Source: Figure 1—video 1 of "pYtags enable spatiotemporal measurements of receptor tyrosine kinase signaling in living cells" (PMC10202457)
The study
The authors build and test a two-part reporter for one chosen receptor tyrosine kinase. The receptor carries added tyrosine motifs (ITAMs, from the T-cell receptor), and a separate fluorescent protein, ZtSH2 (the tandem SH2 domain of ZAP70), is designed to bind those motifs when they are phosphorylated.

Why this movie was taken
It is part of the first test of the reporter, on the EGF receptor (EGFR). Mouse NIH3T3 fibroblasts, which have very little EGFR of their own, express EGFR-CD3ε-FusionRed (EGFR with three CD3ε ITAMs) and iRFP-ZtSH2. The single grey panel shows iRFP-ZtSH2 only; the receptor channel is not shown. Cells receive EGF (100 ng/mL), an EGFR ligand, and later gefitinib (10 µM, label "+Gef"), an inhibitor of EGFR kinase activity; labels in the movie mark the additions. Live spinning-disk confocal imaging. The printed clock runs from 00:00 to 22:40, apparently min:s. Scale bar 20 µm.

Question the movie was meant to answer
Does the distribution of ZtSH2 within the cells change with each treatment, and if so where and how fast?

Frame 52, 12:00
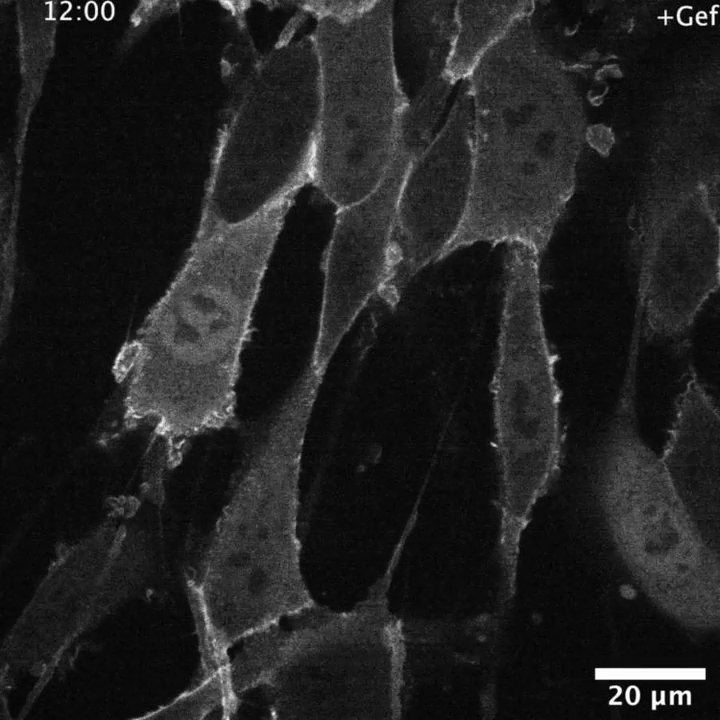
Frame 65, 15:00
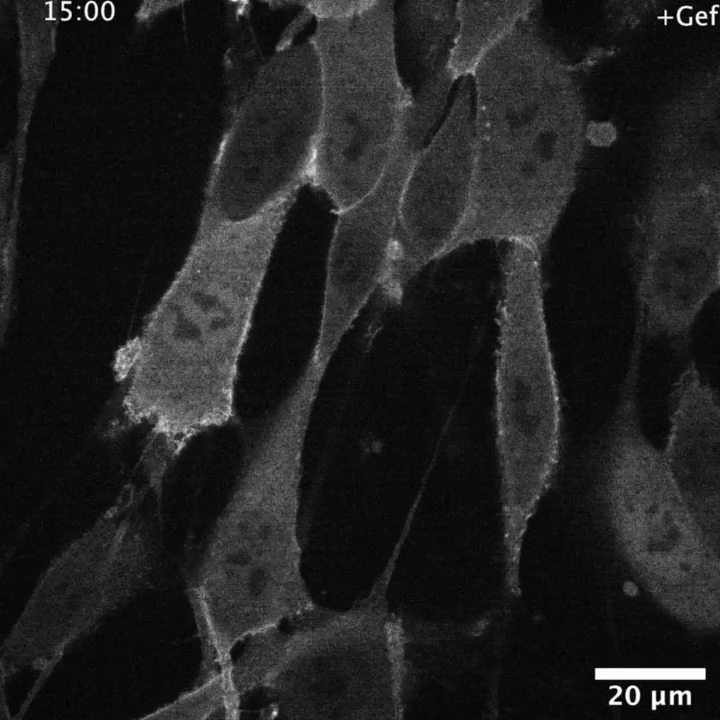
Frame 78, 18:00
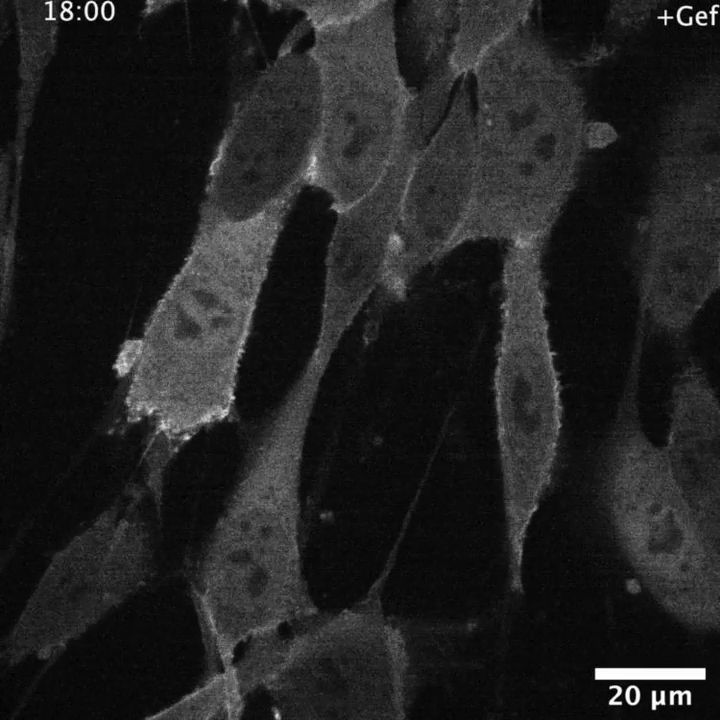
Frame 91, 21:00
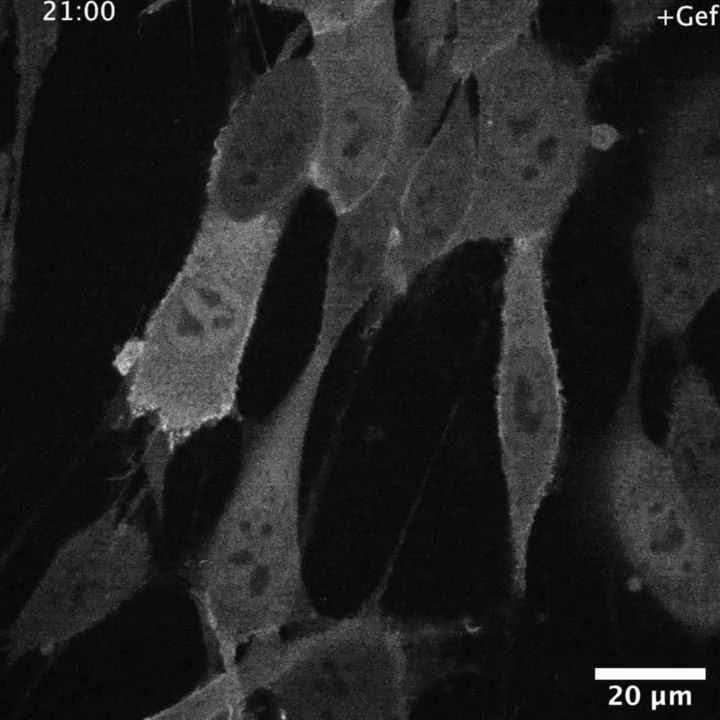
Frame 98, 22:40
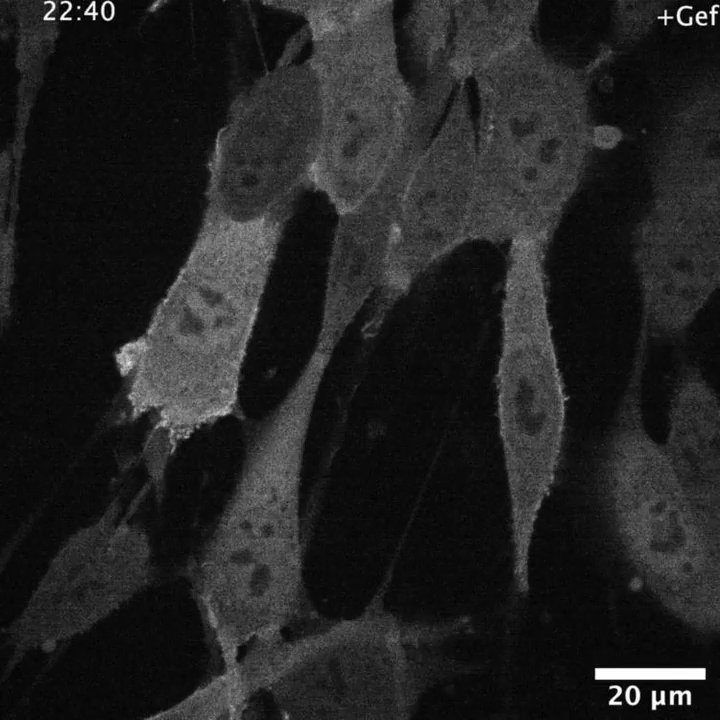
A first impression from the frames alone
Gefitinib-resistant membrane label remains in the cells with most reporter: possible SH2 shielding or another kinase. Seen: the wedge-shaped cell's free edge returns almost to its pre-EGF state, while the spindle cell keeps a bright outline and the rich cell a bright end to the last frame. These two cells hold among the highest reporter levels. Established: bound SH2 domains can shield phosphotyrosines from phosphatases, and Src-family kinases phosphorylate ITAMs in T cells. Inference: abundant ZtSH2 could prolong the phosphorylation it reports, or Src-family kinases in fibroblasts could maintain ITAM phosphorylation without EGFR kinase. Folded membrane is the simpler rival, especially at the frilled end.

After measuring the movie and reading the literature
Membrane label fades unevenly after blocking EGFR
After the EGFR blocker is added, the membrane label fades more slowly in two reporter-rich cells of seven measured, but one edge of the richest cell cleared completely, so reporter level alone cannot explain the delay and its cause is untested.

First, what could not be tested. The movie has one channel, one field and no Src-family inhibitor, and 0 of 3 other movies opened contains an inhibitor phase. The cause of the lingering label is therefore untested.

What is seen. A line of ZtSH2 remains on the spindle cell and on the frilled end of the brightest cell at the last frames, while the wedge cell's edge looks nearly reset. Bleaching and saturation do not explain it. The two cells with most reporter, of seven measured, regained least cytosolic signal: 54% of the loss, against 73-86% in four others; the seventh barely responded to EGF. Cytosol was still rising at the end, so this is slow decay, not shown resistance.

What the first reading missed. Nuclei empty during EGF and refill slowly, so a rim beside a dark nucleus looks too bright. With clean cytosol as reference, 6 of 7 edge segments in the two reporter-rich cells still kept 0.28 or more of their pre-gefitinib excess. One did not: the brightest cell's upper edge fell to 0.29 at 4 min and about 0 at 11 min, like the wedge's lower edge (0.35, 0.03). That cell's lower side kept 0.56 and its folded end 0.75 (six band settings agree on the upper and lower sides). The wedge's upper edge kept 0.41 on a small signal, against a clean contrast.

What follows. One cell with such a range cannot be explained by reporter level alone, though this rests on one edge. Free ZtSH2 was no higher in the spindle than in faster cells (37 against 43 and 45 units). Shielding combined with local factors remains possible. Src-family maintenance is untested: the paper's SYF experiment covers activation. The population average does return to zero by 40 min.

Best account (inference, 65%). Ordinary reversal is unfinished. The slow cells had bound the most reporter and released similar absolute amounts, and the most folded end lagged most. Against this, the column cell carried a high load and recovered 78%, the correlation with load is not significant (p 0.07, n 7), and the spindle's edge is mostly smooth.

Status. The source paper plots the averaged reversal; unequal speed between and within cells is what is left over. Phosphatase-accelerated release of tandem SH2 (PMC8892339) and retention by rebinding (PMC4841779) are known principles. Low interest: mainly a caution about reading rims.

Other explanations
1. Shielding that depends on reporter level (about 10%).
For: the 2 highest-reporter cells of 7 recovered least in cytosol, and 6 of 7 of their edge segments kept label.
Against: 1 segment of the richest cell cleared like the wedge (one edge, whose neighbour overlap changed). Free ZtSH2 in the spindle over the first 4 min (37 units) was no higher than in wedge (43) or column (45); if slowing scales with free reporter, the rich cell (68) would be about 1.6-fold slower than the wedge. Reporter vs rim left: rho 0.43, p 0.34, n 7; this used the nucleus-affected rim values. The dimmest cell also kept 0.44, on a weak signal. Shielding combined with local factors is not excluded.

2. Src-family kinase maintenance (about 5%).
For: established ITAM kinases in T cells.
Against: continuing decay; population average returns to zero. The paper's SYF test covers activation, not gefitinib, so this is not tested.

3. Local dephosphorylation, receptor density or SH2 rebinding (about 15%).
For: graded decay along 1 cell.
Against: coincides with folding at its slow end; no receptor channel.

4. Imaging or measurement artefact for most of it (about 5%).
For: repeated frames, drift, nuclear emptying inflating rims, sloped pre-EGF edges.
Against: cytosol recovery agrees.

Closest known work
Nearest: PMC10202457, the source (opened): same cells and drug, averaged reversal; amplitude depends on EGFR:ZtSH2. Left over: unequal reversal speed between and within cells, seen in one field.

PMC8892339 (opened at passages): says tight ZAP70 binding would shield ITAMs from CD45, and shows phosphatase accelerating unbinding of tandem SH2. Same domain; differs in CD45, peptides and no EGFR.

PMC4841779 (opened at passages): EGFR site clustering and rebinding slow SH2 release in live cells. Same principle; differs in GRB2 SH2 and EGF only, no gefitinib. Oh 2012 seen only as cited there.

A search for direct SH2 protection in living cells returned no such paper.

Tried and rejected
First rim pass used interior bands overlapping nuclei (spindle right 0.75, rich right 0.57 left) and was replaced. Dropped, though they point towards retention: left edges of spindle (1.63) and rich cell (1.15), rich end (1.01), big cell's lower left (1.14), right-mid cell (0.57), because sloped pre-EGF edges or small signals make the fractions unreliable. Dim cell edge gave negative fractions. Exponential fits often hit bounds or negative plateaus. Spindle width at row 400 includes a neighbouring blob mid-movie. The defocused lower-right cell (no EGF response) served as control: rim ratio 0.74-0.86 throughout. Literature searches for live reversal by gefitinib gave nothing closer.

